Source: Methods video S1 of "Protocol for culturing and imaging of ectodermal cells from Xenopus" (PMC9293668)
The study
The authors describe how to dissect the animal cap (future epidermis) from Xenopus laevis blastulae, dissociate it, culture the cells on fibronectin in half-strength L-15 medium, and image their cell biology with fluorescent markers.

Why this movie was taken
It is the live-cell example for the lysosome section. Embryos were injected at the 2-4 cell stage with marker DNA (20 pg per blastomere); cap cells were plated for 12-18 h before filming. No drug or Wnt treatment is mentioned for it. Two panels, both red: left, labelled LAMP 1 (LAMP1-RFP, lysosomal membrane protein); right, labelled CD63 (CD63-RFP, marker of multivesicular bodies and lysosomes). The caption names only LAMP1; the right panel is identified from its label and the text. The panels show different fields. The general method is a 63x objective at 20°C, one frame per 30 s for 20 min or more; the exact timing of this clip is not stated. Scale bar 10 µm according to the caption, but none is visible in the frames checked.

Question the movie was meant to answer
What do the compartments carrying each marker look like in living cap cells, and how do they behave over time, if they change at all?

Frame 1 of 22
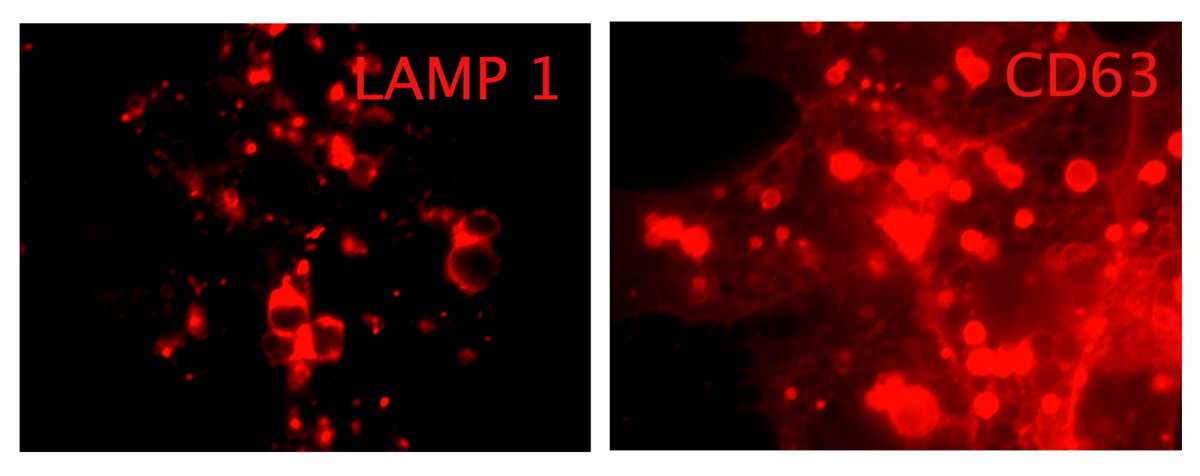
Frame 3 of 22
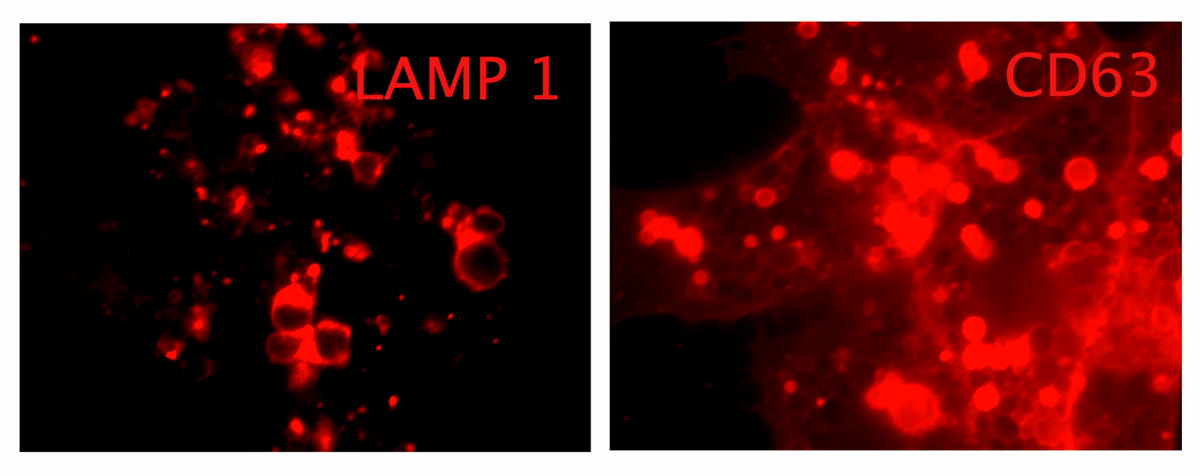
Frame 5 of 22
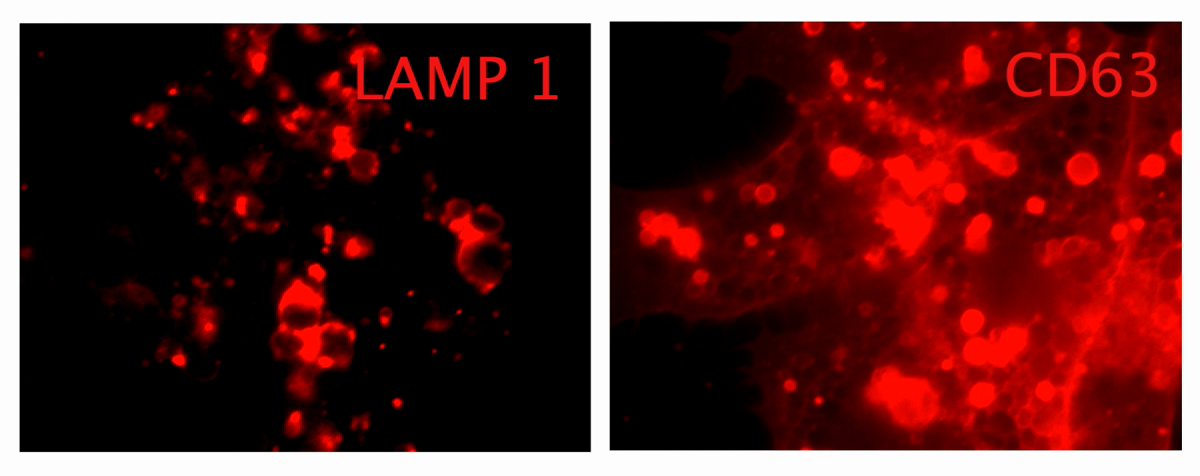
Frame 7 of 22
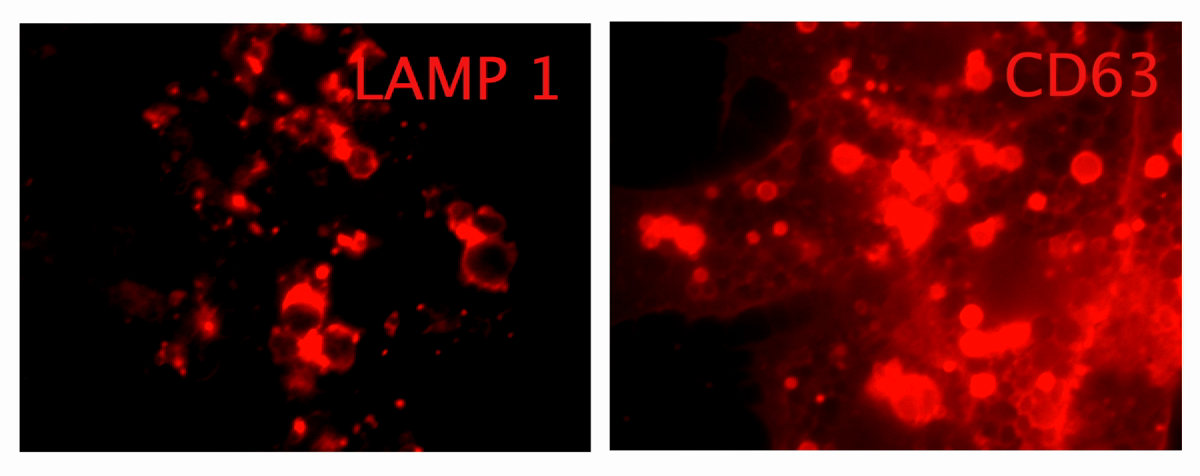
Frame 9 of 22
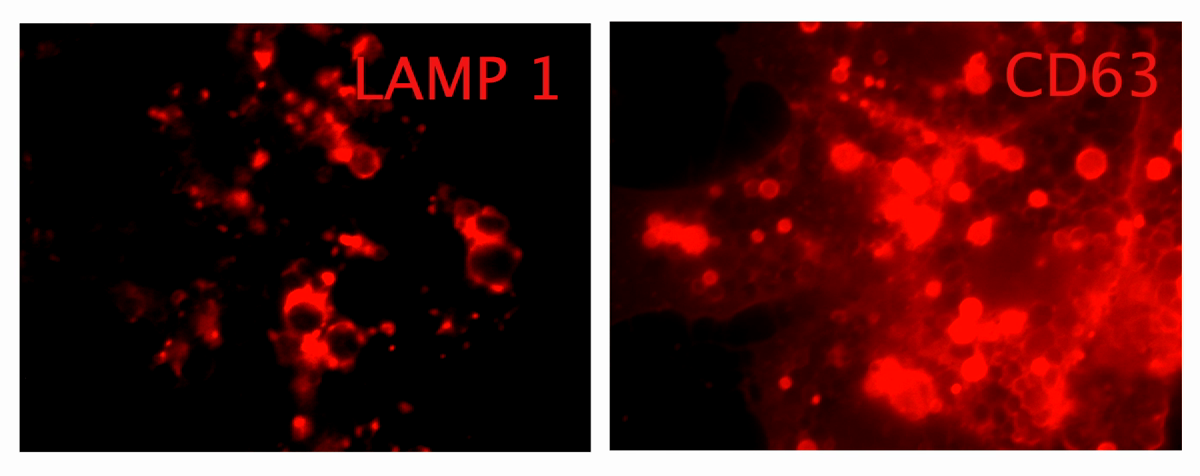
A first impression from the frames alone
A small CD63 body travels toward the cell margin, passing a large neighbour that moves inward. Seen: the small body starts nearer the cell interior than the large round body and ends nearer the margin, so the two exchange order. It makes its biggest outward step at frames 7-9, then moves back and forth (frames 9-21), while the rod parts and the large body move inward throughout. The notes recorded only the 7-9 jump. Established: late endosomes and lysosomes can move both ways on microtubules using kinesin and dynein. Inference: the cell may sort these carriers by size or motor load, with small ones escaping the inward flow that carries large ones. A thin dim centre at frame 19 suggests a single hollow vesicle rather than a fragment.

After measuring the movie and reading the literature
One small lysosome moves outward against cell contents
In one frog embryo cell culture, one small lysosome-like body out of 28 tracked bodies that could be tested jumped about 3.5 micrometres outward in one time step while most of the surrounding material moved inward, and afterwards it only jiggled in place.

What could not be tested comes first. Nothing here labels microtubules, blocks motors or resolves depth, so any mechanism is inference. The idea that cells sort these carriers by size was tested as far as the movie allows, and came out unsupported.

What is seen is one event. A CD63 body roughly 1.5-2 µm across starts nearer the cell interior than a 4 µm body and ends nearer the lower border. The small one moves 36 px downward, the large one 77 px upward, and they exchange order. The file holds 11 distinct images, each shown twice, so the "frame 7-9" jump is one interval, probably 30 s. It covers about 3.7 µm. From frame 9 to 21 the body steps back and forth with no net change.

The surroundings were mostly moving the other way. During the jump 46 of 61 checked windows moved inward by at least 5 px, with a median of 6 px; 4 of 61 moved outward. Yolk to the right moved 16-17 px inward. The body thus travelled 4.4-6 µm relative to its neighbours, although flow closest to it could not be measured. "Toward the margin" is also partly the margin's doing: the brightness border retracts and accounts for about half of the closing gap.

The event is rare here. Of tracks where flow was strong enough to test, 1 of 9 small bodies and 0 of 19 larger ones made a clear step against it. That does not show a size difference. Two other small bodies were carried inward. Small bodies do wander more from local flow, but some links are wrong, and in a published test swelling lysosomes lowered diffusion without changing active velocity.

Identity across the jump is probable, not proven. No compact body occupies the new site beforehand, and a second linker joins the same positions. But the automatic track ends at frame 13, frames 15 and 17 needed hand seeding, and frame 21 has a faint second spot. DIC is too crowded to place the body in one cell. The hollow centre at frame 19 is excluded as evidence because the pixels are saturated.

The simplest reading is an outward run by one late endosome or lysosome, a kind of movement already described, in cytoplasm drifting inward. The paper shows this field only as a still in Fig. 1C and says lysosomes are very dynamic; its other figures do not bear on motion. The other movie has no lysosome marker.

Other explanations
(a) Identity switch or two bodies changing focus at 7-9: about 17%. For: single plane, track automatic only to f13, f15/f17 missed, second spot in f21, old site in f9 not completely empty. Against: no body at the new site before the jump; needs two coincident events.
(b) Body in the overlapping edge of a neighbouring cell, at the cell-cell interface, or tethered to the large body: about 13%. For: a bright line, possibly a boundary, runs past it in f1 and a stalk reaches toward the large body in f11-f17; DIC too crowded to decide. Against: the cluster on its other side also flows inward.
(c) Passive displacement or local backflow as the large body pushes past: about 10%. For: largest opposite steps coincide; 4 of 61 windows outward; flow closest to the body unmeasured. Against: 46 of 61 windows inward.
(d) Sorting by size or motor load, as the first reader suggested: less than 8% (not exclusive of the main reading). For: small bodies wander more from local flow (median residual 2.5 px at diameter 5-10, 0.7 px at 20-34; Spearman -0.46 over 303 non-independent links, some wrong). Against: 8 of 9 testable small tracks make no clear step against flow, including a 10 px body carried inward; two low-left bodies (14 and 10 px) moved inward 24 and 27 px; swelling lysosomes left active velocity unchanged.
(e) Whole-frame drift or splice: excluded; regions move differently.

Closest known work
Nearest, passages read: PMC3908945. Same: individual lysosomes move outward and inward, and larger ones diffuse less. Differs: cultured cells with swollen lysosomes, no bulk inward flow described in the passages; active velocity did not depend on size, which speaks against the sorting idea. Left as new: only one example in a yolk-filled frog cell, against a moving background.
PMC9452499 (passages read): review of ARL8, kinesin and dynein two-way transport; mechanism, not this cell.
PMC8938454 (passages read): RUFY3 loss gives smaller, more peripheral, faster lysosomes in HeLa; a size-position link is already in print.
PMC7759381 (passages read): acidic organelles co-move with cytoplasm and move inward by dynein in Xenopus egg extract; extract, not cap cells.
PMC3240744 (abstract only): Arl8-SKIP-kinesin-1 outward transport.

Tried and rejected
Template tracking of the small body failed (it jumped to the large body), so hand-seeded centroids were used. A check seeds were about 10 px off for low bodies; its displacements are not used, and the earlier statement about the "mid" body is withdrawn. The first linker's 30 px gate excluded the target's own step; a 45 px gate recovered it independently (residual 39.1 px). That same run gave one other small track with residual 29.7 px, which ended without a step against flow and is probably a mislink. My earlier statement that no flow window goes outward was too strong and is replaced by the counts in a check. First edge finder jumped; threshold 130 was unstable in f1-f3. Hollow centre rejected as saturation. The LAMP1 panel was not tracked for a similar event.

